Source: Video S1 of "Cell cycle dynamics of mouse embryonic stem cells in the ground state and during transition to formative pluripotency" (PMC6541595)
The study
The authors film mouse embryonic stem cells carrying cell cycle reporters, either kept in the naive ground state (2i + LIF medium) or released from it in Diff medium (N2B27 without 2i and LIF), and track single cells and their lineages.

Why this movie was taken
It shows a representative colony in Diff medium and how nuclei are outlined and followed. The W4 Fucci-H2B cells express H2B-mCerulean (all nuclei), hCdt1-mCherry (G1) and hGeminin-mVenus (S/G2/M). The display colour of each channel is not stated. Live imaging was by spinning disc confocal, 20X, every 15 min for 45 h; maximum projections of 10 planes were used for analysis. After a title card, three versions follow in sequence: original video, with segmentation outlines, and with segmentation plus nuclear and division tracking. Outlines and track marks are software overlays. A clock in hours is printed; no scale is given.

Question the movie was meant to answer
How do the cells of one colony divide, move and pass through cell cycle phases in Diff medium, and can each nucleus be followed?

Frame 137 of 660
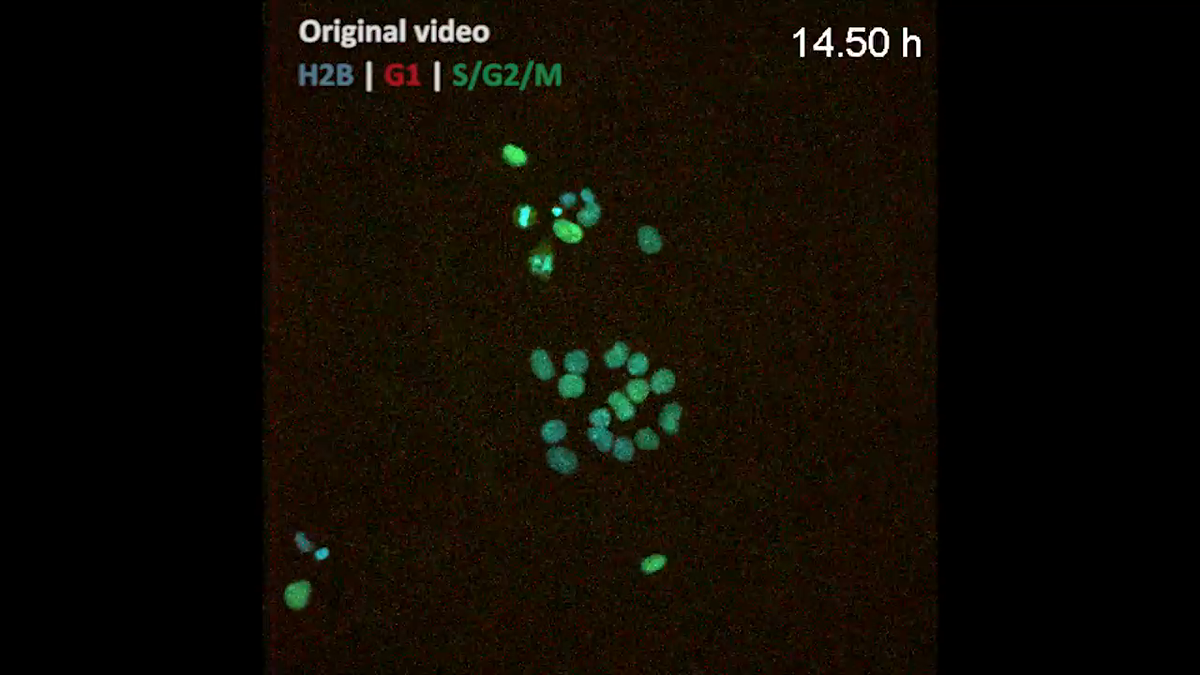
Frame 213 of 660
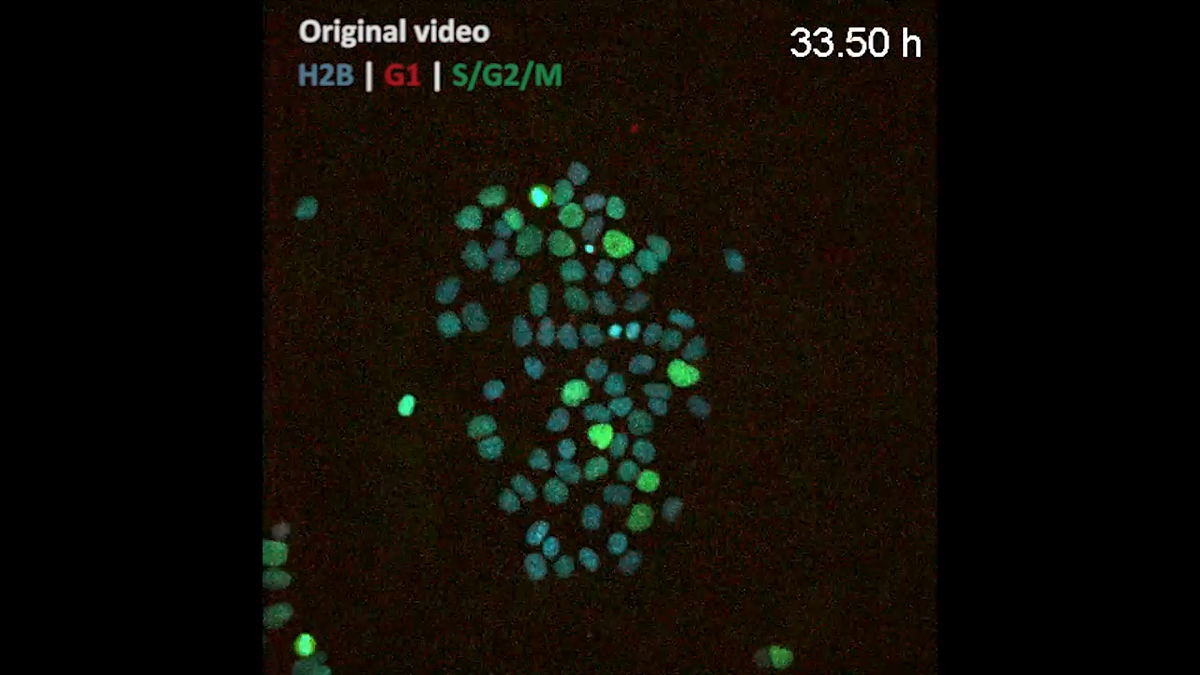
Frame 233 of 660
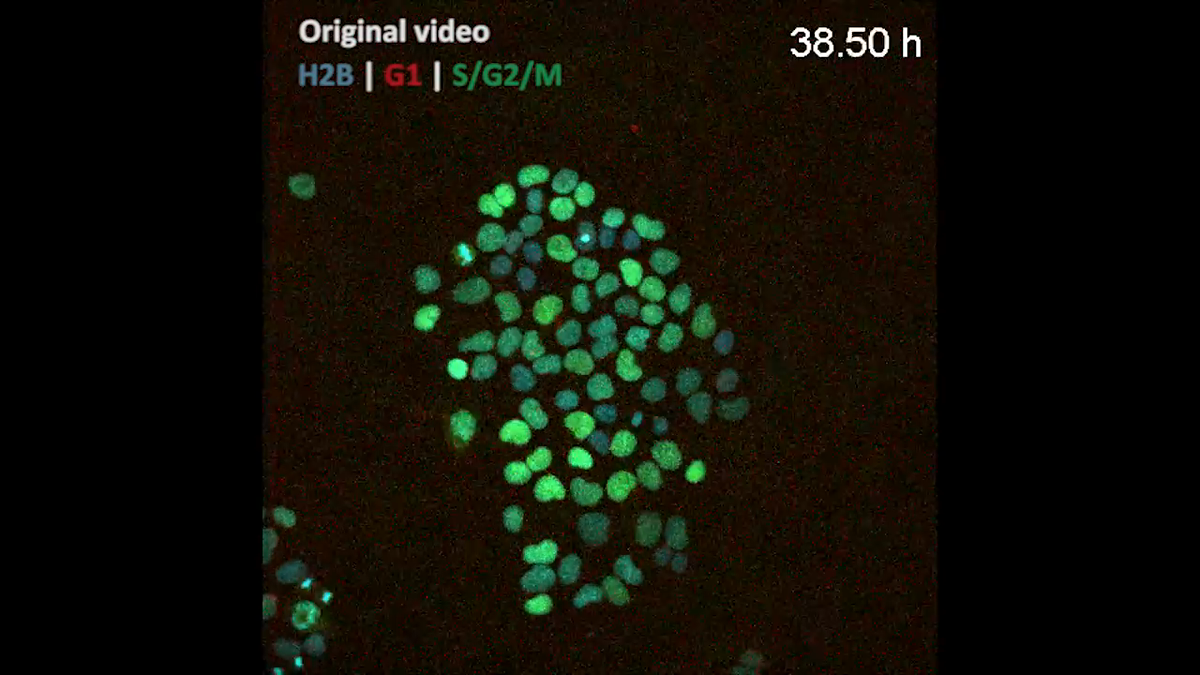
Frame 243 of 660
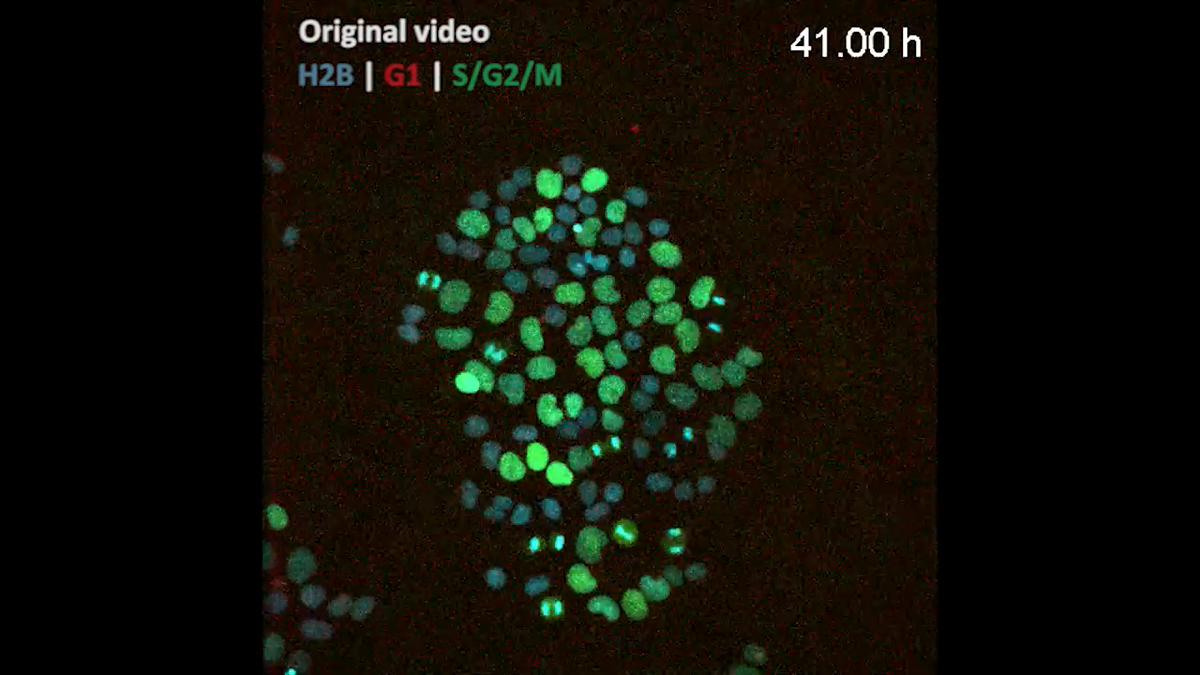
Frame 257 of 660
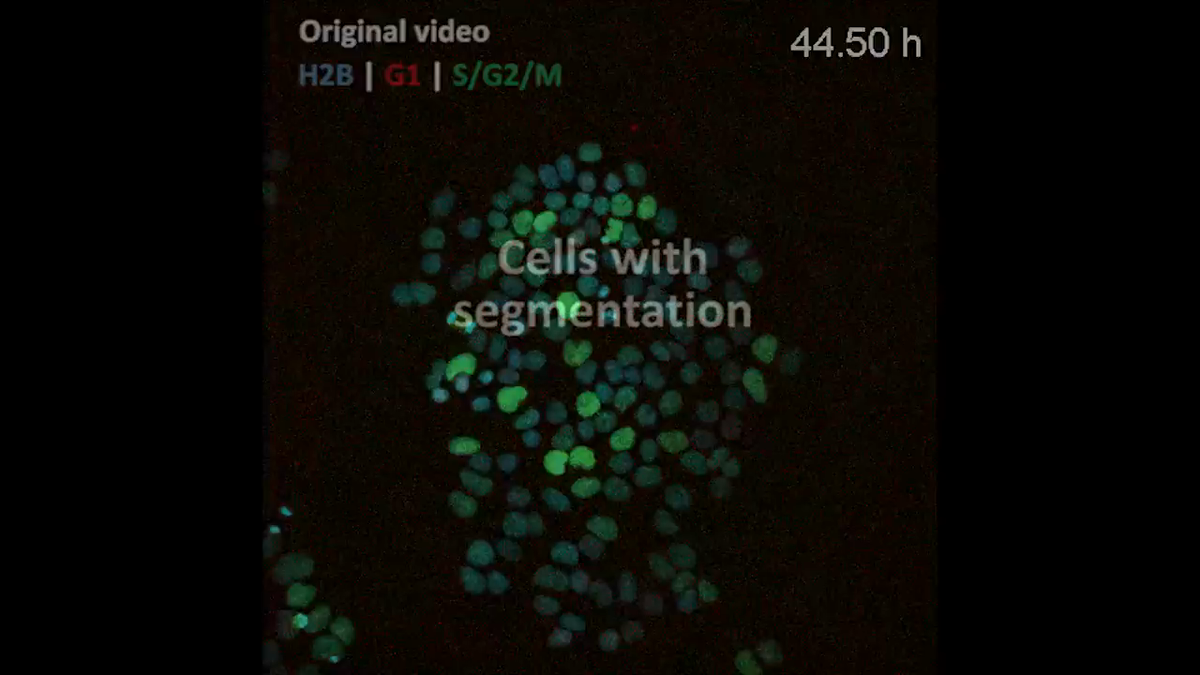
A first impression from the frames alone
A dead cell's chromatin persists for more than 30 h and stays with dividing neighbours. Seen: one nucleus collapses at about 12.5 h. A compact, H2B-bright body without hGeminin remains to 45 h, overlapping or next to nuclei that divide at about 20, 31.5 and 42.5-43 h. Established: pluripotent and embryonic epithelial cells can engulf apoptotic neighbours. Inference: the body is probably inside a neighbour and passed to one daughter at each division. Its H2B fluorescence is barely cleared, which suggests slow phagosome digestion or a corpse stuck on the surface.

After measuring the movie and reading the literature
A dead nucleus remnant lingers 30 hours
In one film of a mouse stem cell colony, one nucleus collapsed at about 12.5 hours and its small bright remnant stayed for over 30 hours beside one family of dividing cells, but the film cannot show whether a living cell had swallowed it.

What cannot be tested comes first. Whether the remnant is inside a cell needs z-slices or a membrane label; the movie offers only 20X maximum projections, one event and no second movie.

The event itself is real. At 12.5 h one of seven nuclei in the upper group collapses into a two-lobed, then round, bright body; no daughters follow. It halves in area by 14 h and persists as a spot about 8 px wide in 64 of 64 kept frames to 44 h, the only such body found within the colony. Death is the natural reading, though no death marker was used.

Three details need correcting. The remnant is at or near the display ceiling in most frames (blue peak >=250 in 40 of 64), so its brightness says nothing about digestion, and absence of hGeminin cannot be measured. Its area does fall slowly. And compact and bright is not proof of death here: a lower-left nucleus stayed compact for some 16 h, changed cycle colours, then apparently migrated and divided. The remnant is much smaller and never visibly changes colour.

Was it swallowed and inherited? One lineage stays close: its nucleus is nearest in 46 of 51 frames from 17.5 h, through divisions at 20, 31.5 and 42.5-43 h. Motion, after removing local flow, correlates at about 0.4 in both complete cycles. But another nucleus was nearer at 14.5-17 h and at two of the mitoses, a neighbour's motion correlates better in the last cycle, and 4 of 15 and 8 of 24 ordinary nuclei keep a nearest neighbour as faithfully for a cycle. I have no three-cycle null.

The most direct available test uses mitosis, when hGeminin fills the cytoplasm and draws the cell outline. In 3 of 3 mitoses the body's centre lies outside that outline: clear by 1-2 px at 20 and 31.5 h with no bulge toward it, and touching at 42.5 h, where the outline is slightly longer on that side. A remnant held on or between cells fits best. A phagosome at the cell edge under thin cytoplasm is not excluded, and the test has no positive control.

The paper counts apoptosis (17 of 1601 cells) but does not follow dead cells; Figs 1-4 and supplementary pages 2, 3, 7 and 8 do not show it. The nearest opened paper reports engulfment of dead cells, and persistence of some, in mouse blastocysts; slow breakdown and one-daughter cargo inheritance are known elsewhere. What is left is a single example of a long-lived remnant, not evidence of inherited engulfment.

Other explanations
1) Engulfed and passed to one daughter at each division (about 30%). For: proximity in 46/51 frames, overlap with the nucleus at 20.5-21, 27-29 and 37.5-40.5 h, motion r about 0.4, slightly longer outline toward the body at 42.5 h. Against: outside or only touching the outline in 3 of 3 mitoses; a different nucleus nearest at 14.5-17 h; projection overlap is also what a body above or below gives.
1b) Inside a different neighbour, or changing hands (about 5%). For: another nucleus is nearer in frames 137-147, 159 and 249. Not testable, as interphase cytoplasm is unlabelled.
2) Living compact nucleus (under 3%). For: one lower-left nucleus stayed small and still from about 13.5 to 30 h, changed G1/S colours, then apparently migrated and divided at about 42.5 h. Against: the body is about 50 px versus 119-190 px, never visibly changes colour, never divides.
3) Micronucleus or mitotic chromatin fragment (about 2%). Against: a whole nucleus is lost where it appears.
4) Display or compression artefact (under 1%). Against: a moving round object in 64 of 64 frames.

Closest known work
Nearest: PMC8085119 (opened). Mouse blastocyst cells engulf dead neighbours (>20% of apoptotic cells engulfed by membrane staining); it cites time-lapse of epiblast cells engulfing apoptotic bodies, and says some dead cells persist through preimplantation. Same: early mouse pluripotent-type cells with dead neighbours, persistence of some corpses. Differs: fixed blastocysts, no single remnant followed.
PMC5624876 (opened): in tumour-cell entosis the last stage lasts >24 h, so slow breakdown of an internalised cell is known. Differs: entosis, human carcinoma lines.
PMC2535564 (opened): phagosome cargo in dividing macrophage-like cells is shared by chance for beads, and a fused phagosome goes to one daughter. Differs: yeast and beads.
PMC5712531, PMC3485219 (search results only): efferocytosis by non-professional phagocytes.
Left as new: only the example, one nuclear remnant followed for about 31 h beside a dividing lineage in mouse ES cell culture.

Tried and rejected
H2B brightness as a clearance clock: rejected, display clipped. Enclosure from overlap with a nucleus: rejected, maximum projection. Nearest-neighbour persistence as proof of carriage: rejected, 4/15 and 8/24 ordinary nuclei do as well over one cycle. Thresholded outline at 20 h: merged with a neighbour, replaced by line and angular profiles. Even frames: not decoded. Lower-left bright body as a second corpse: rejected, its colour cycles and it apparently moves and divides. Not run: sister-versus-carrier cycle length, three-cycle null, z-slice or membrane tests.

